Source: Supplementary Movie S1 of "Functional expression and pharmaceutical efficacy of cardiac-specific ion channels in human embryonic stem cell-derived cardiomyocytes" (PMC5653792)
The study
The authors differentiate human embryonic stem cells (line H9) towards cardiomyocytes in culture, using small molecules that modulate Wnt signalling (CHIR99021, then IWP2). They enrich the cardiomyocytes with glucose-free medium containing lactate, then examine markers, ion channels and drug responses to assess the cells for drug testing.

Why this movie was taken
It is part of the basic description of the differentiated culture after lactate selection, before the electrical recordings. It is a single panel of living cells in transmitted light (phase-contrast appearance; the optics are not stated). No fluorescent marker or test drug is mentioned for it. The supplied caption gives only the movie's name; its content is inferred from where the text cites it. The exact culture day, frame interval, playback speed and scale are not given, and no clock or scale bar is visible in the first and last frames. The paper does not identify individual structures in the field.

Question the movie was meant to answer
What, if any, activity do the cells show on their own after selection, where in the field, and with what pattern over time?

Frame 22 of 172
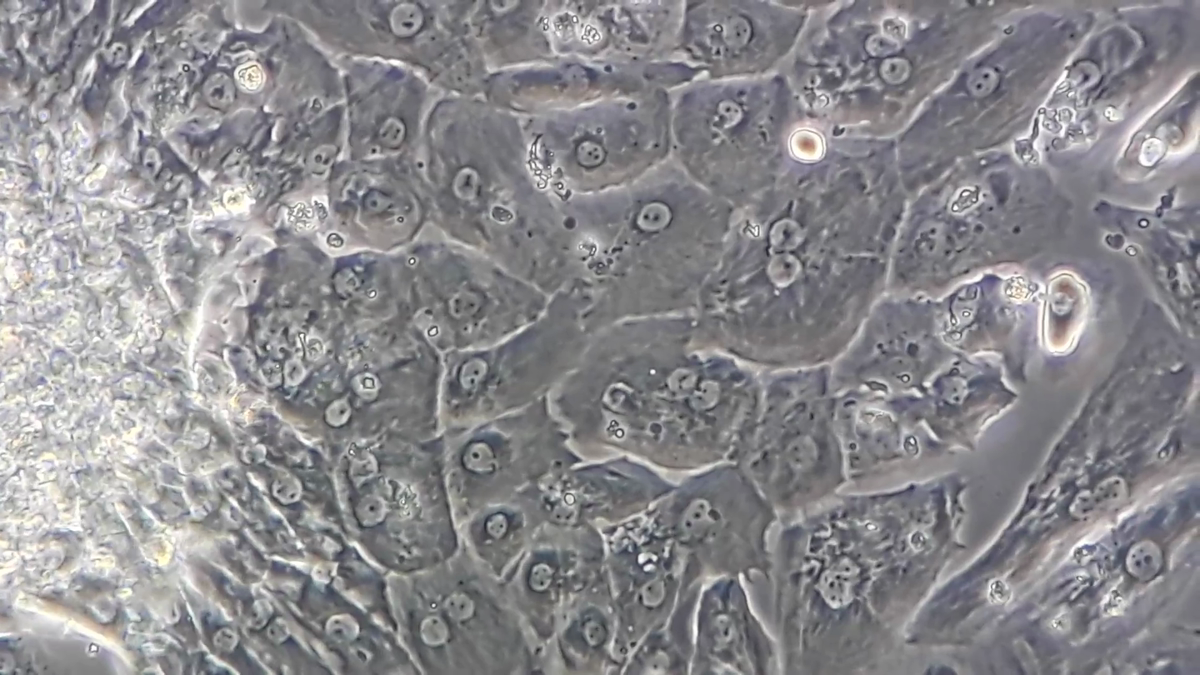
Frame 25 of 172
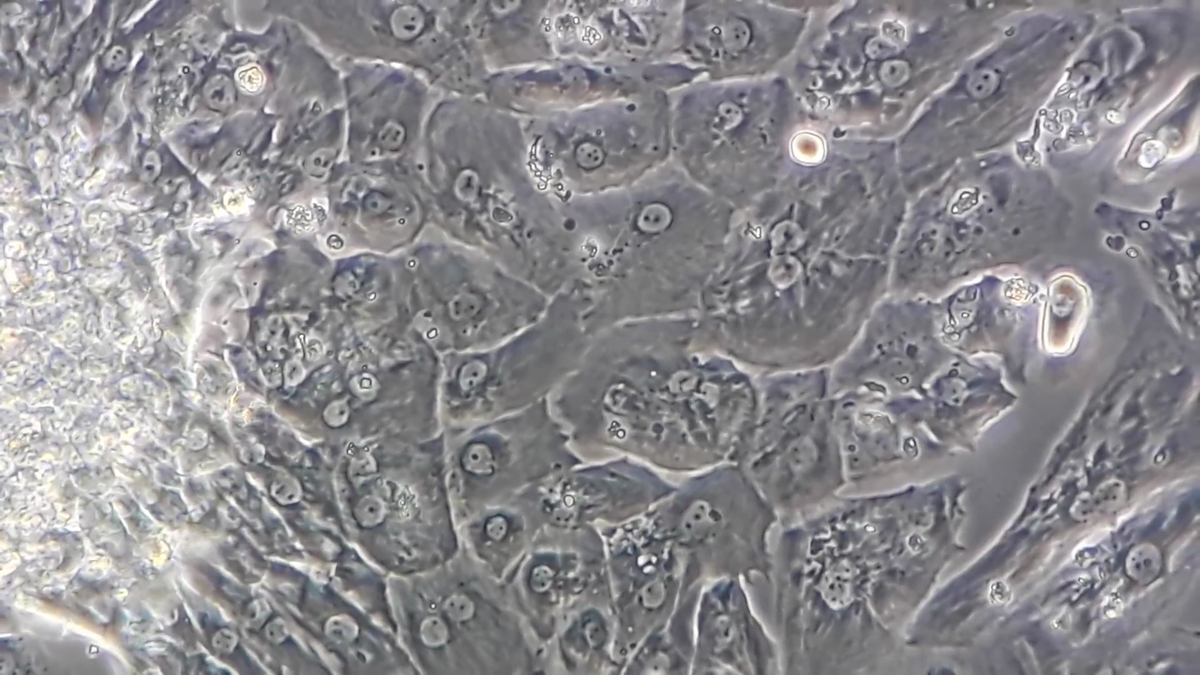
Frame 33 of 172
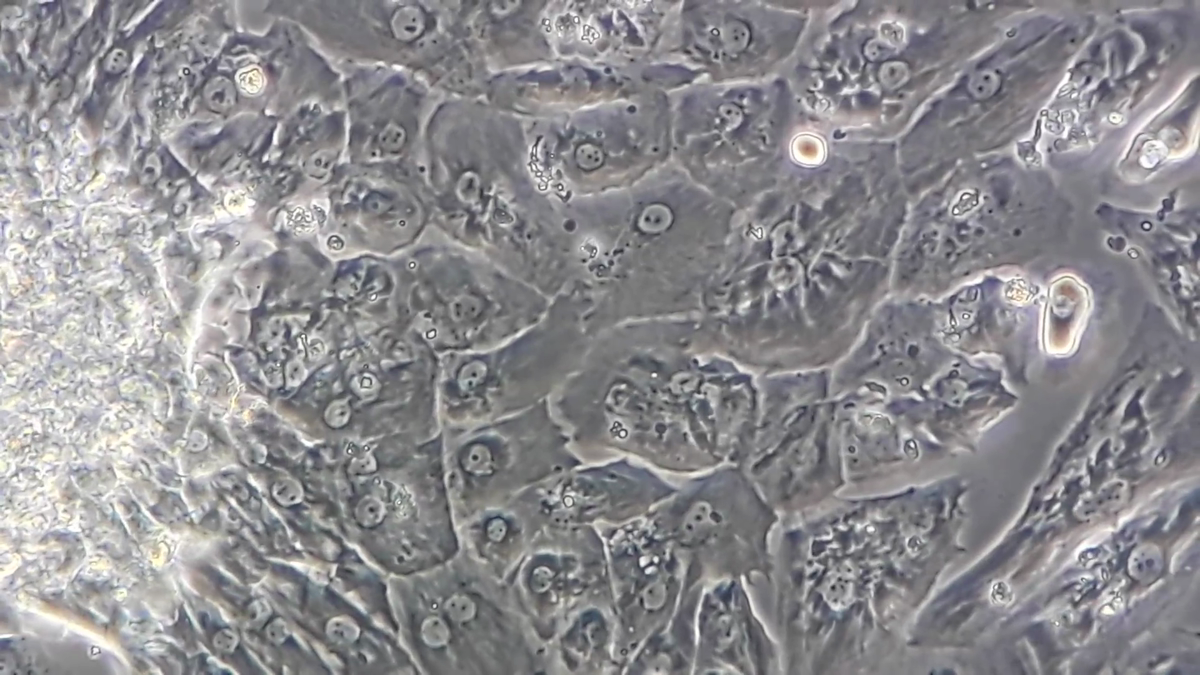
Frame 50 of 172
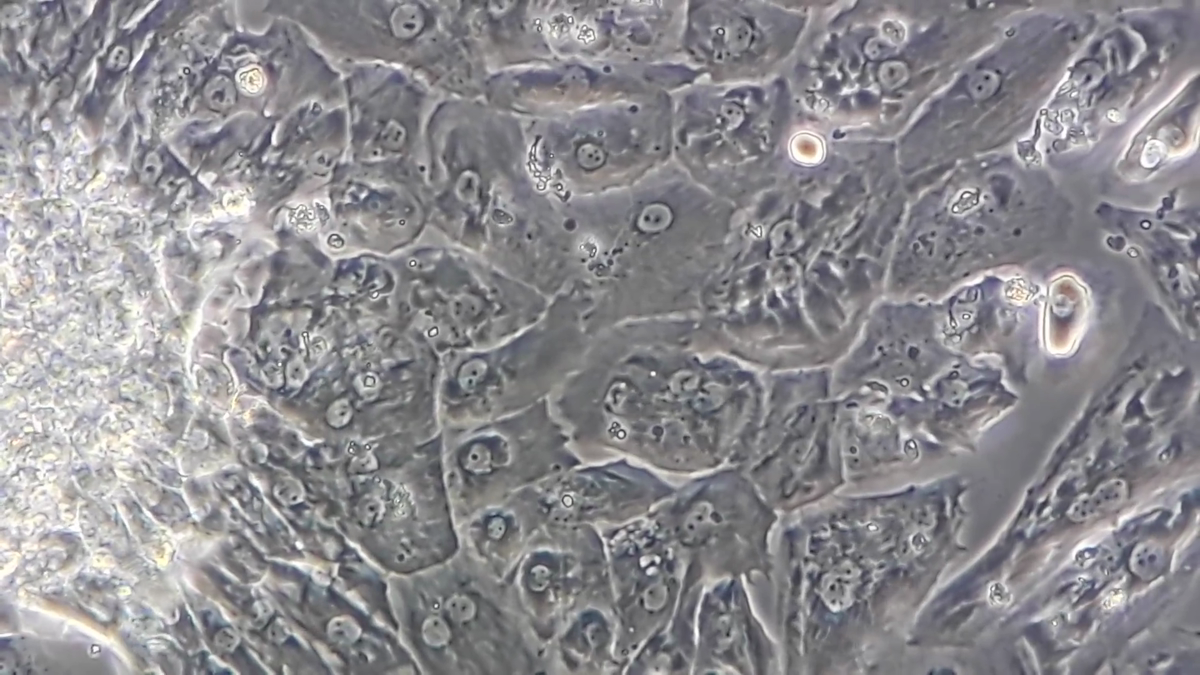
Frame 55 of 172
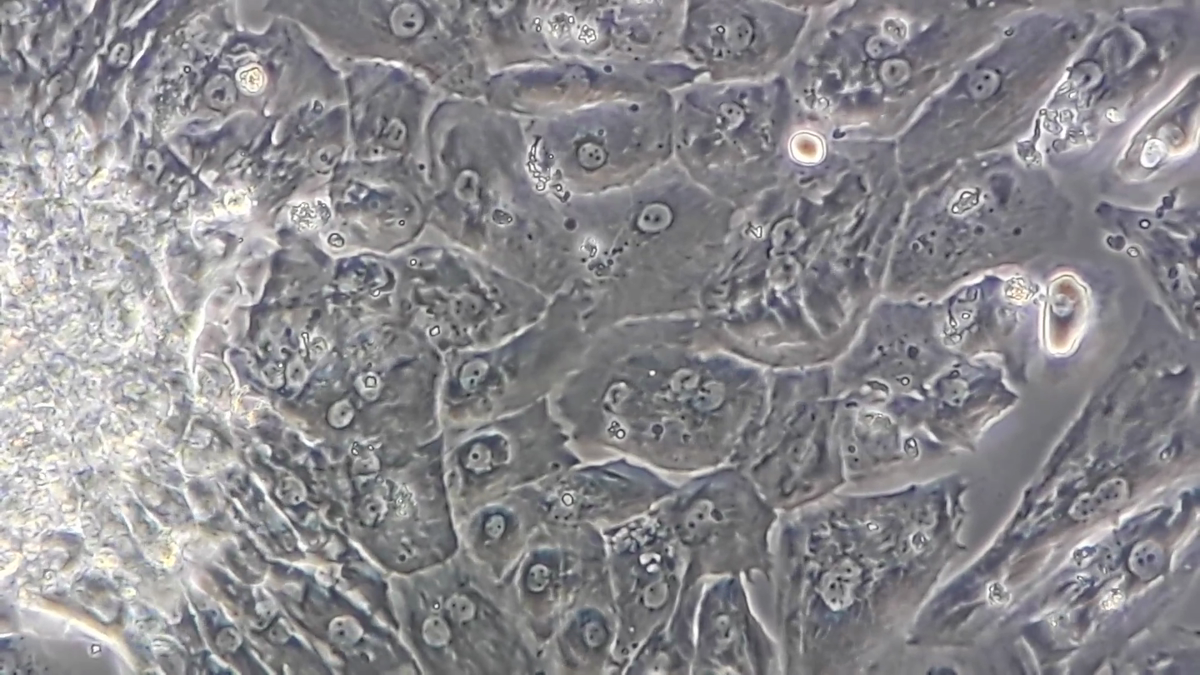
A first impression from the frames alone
Folding moves through one cell: it starts and clears first around the nuclei, and reaches and leaves the lower edge last. Seen: around frames 25-33 the ridges sit around the nuclei. By about 44-50 they extend toward the lower edge. At 54-55 the nuclei begin to clear while folds persist below, and at 59-61 mainly the lower folds remain. Frames 130-165 repeat this sequence. Known: an action potential normally activates a whole cardiomyocyte almost at once, but immature cells lacking T-tubules can have uneven calcium release. Inference: the contracted zone may travel slowly from nucleus to edge, through a calcium wave, a gradient in myofibril density, or fast myofibrils near the nuclei in series with slower ones near the edge. The slow rise and quicker release set this cell apart from its neighbours. Passive stretch and compression by those neighbours could also shape the sequence.

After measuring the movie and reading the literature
Edge folds appear late in one stretched cell
In both recorded beats of one lab-grown human heart cell, folds appear around the nuclei first and near the lower edge later; that edge is first stretched while its neighbours shorten, so pulling by neighbours is a likely cause and a slow contraction wave inside the cell is not needed, but neither cause was tested directly.

What cannot be tested comes first: the movie has no calcium signal, no stain of this cell and no way to remove its neighbours, so the cause of the fold sequence stays inferred. The sequence itself is seen in 1 cell, in 2 of 2 beats.

Heart muscle cells in a sheet beat together but not equally, and a strong cell can stretch a weaker one within the same beat. The question is whether folds that seem to travel over one binucleate cell show contraction moving inside it, or such a contest.

Folds appear beside the nuclei at frames 24-26, just below them at 31, and near the lower edge at 43-45; the next beat repeats this 104-105 frames later, while a quiet cell stays flat. Clearing is less ordered: only the right flank clears clearly early (53); the rest clears at 58-60.

Early in the beat the lower part of the cell is stretched by about 2.5% in area, while two neighbours shrink by more than 4%. The neighbours begin to recover at about frames 34-36, the cell begins to narrow at about 34, and all its zones reach greatest compression within about 3 frames (54-57; 156-159 in beat 2). Of 8 image blocks in this cell that fold late, 7 were stretched early in both beats, against 6 of 13 that fold early. Lower folding follows the narrowing of the cell, beat 1 predicting beat 2 with R2 0.93. No contraction front is seen moving from nuclei to edge.

Other results weaken the neighbour account. Lower folds begin at frames 26-30, before the neighbours release. Elsewhere in the field only 9 of 19 late blocks were stretched early, although that exceeds 17 of 120 early ones. Neighbour texture alone predicts nothing (R2 about 0). Strain turns to compression later at the margin than around the nuclei, and its local values are uncertain by about 1%.

Neighbour pull is therefore the likeliest main cause in this cell, at about 55%. An internal strength gradient is about 30% and may act with it. A calcium wave, about 12%, is not excluded, but the unequal rise and fall lags and the gradual ramp speak against it; published centre-to-edge calcium delays are 50-100 ms, and the movie's frame interval is unknown.

The paper only states that the cells beat; Fig. 1, Fig. 5 and both supplementary figures do not show it. The principle is published: monolayers on rigid dishes contract in several phases, modelled as stronger cells stretching weaker ones (PMC9299844). What remains new is one cell's fold sequence, a new case of a known kind.

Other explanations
1. Internal strength or stiffness gradient, active perinuclear zone in series with a weaker margin (about 30%, possibly together with neighbour pull). For: perinuclear zone resists early stretch; strain sign change comes later at the margin; lower ramp starts before neighbour release; 10 of 19 late blocks outside this cell had no early stretch. Against: no stain of this cell; strain peaks nearly together.
2. Calcium wave from the nuclei (about 12%). For: central-to-peripheral calcium delay of 50-100 ms and perinuclear stores in hiPSC-CMs (PMC5808345). Against: rise lag 15-23 frames but fall lag about 1-7; a ramp, not a front; at an assumed 25-30 frames/s the rise lag would be about 0.5-0.9 s. True rate unknown, calcium not imaged: not excluded.
3. Focus, drift or compression artefact (under 3%). Against: regional, 2 of 2 beats, quiet cell flat, landmarks move accordingly.

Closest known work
Nearest: PMC9299844 (opened, passages read): hiPSC-CM monolayers on rigid glass/plastic show multiphasic, regionally different contraction despite identical action potentials; absent in single cells, detached sheets and hydrogels; its model has stronger cells shortening and weaker neighbours stretched, with reversal within a beat. Same: stretched early, shortened late. Different, and all that is left as new: the sequence read from surface folds inside one identified cell.
PMC13574337 (opened, passages): sarcomere tug-of-war inside hiPSC-CMs on stiffer gels; largely stochastic there, repeated in both beats here.
PMC5808345 (opened, passages): centre-periphery calcium delay; supports rival 2, no folds.
PMC3984432 (opened, passages): sector-wise video analysis of non-uniform beating in isolated iPSC-CMs; no neighbours or fold sequence.
PMC2671137 (search listing only, a check, not opened): calcium release control in hESC-CMs.

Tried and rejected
Duplicate or spliced frames: none. Jitter as cause: registered, quiet cell flat. Lower folds as a delayed copy of nuclear folds: plateau against ramp, unequal lags. Lower folds as a mirror of the lower-left neighbour's texture: R2 about 0. Early stretch as a general rule for late folding across the field: only 9 of 19 late blocks outside this cell, so not claimed. One script failed on syntax, rerun as a check. Speed not calculated: no frame interval or scale.

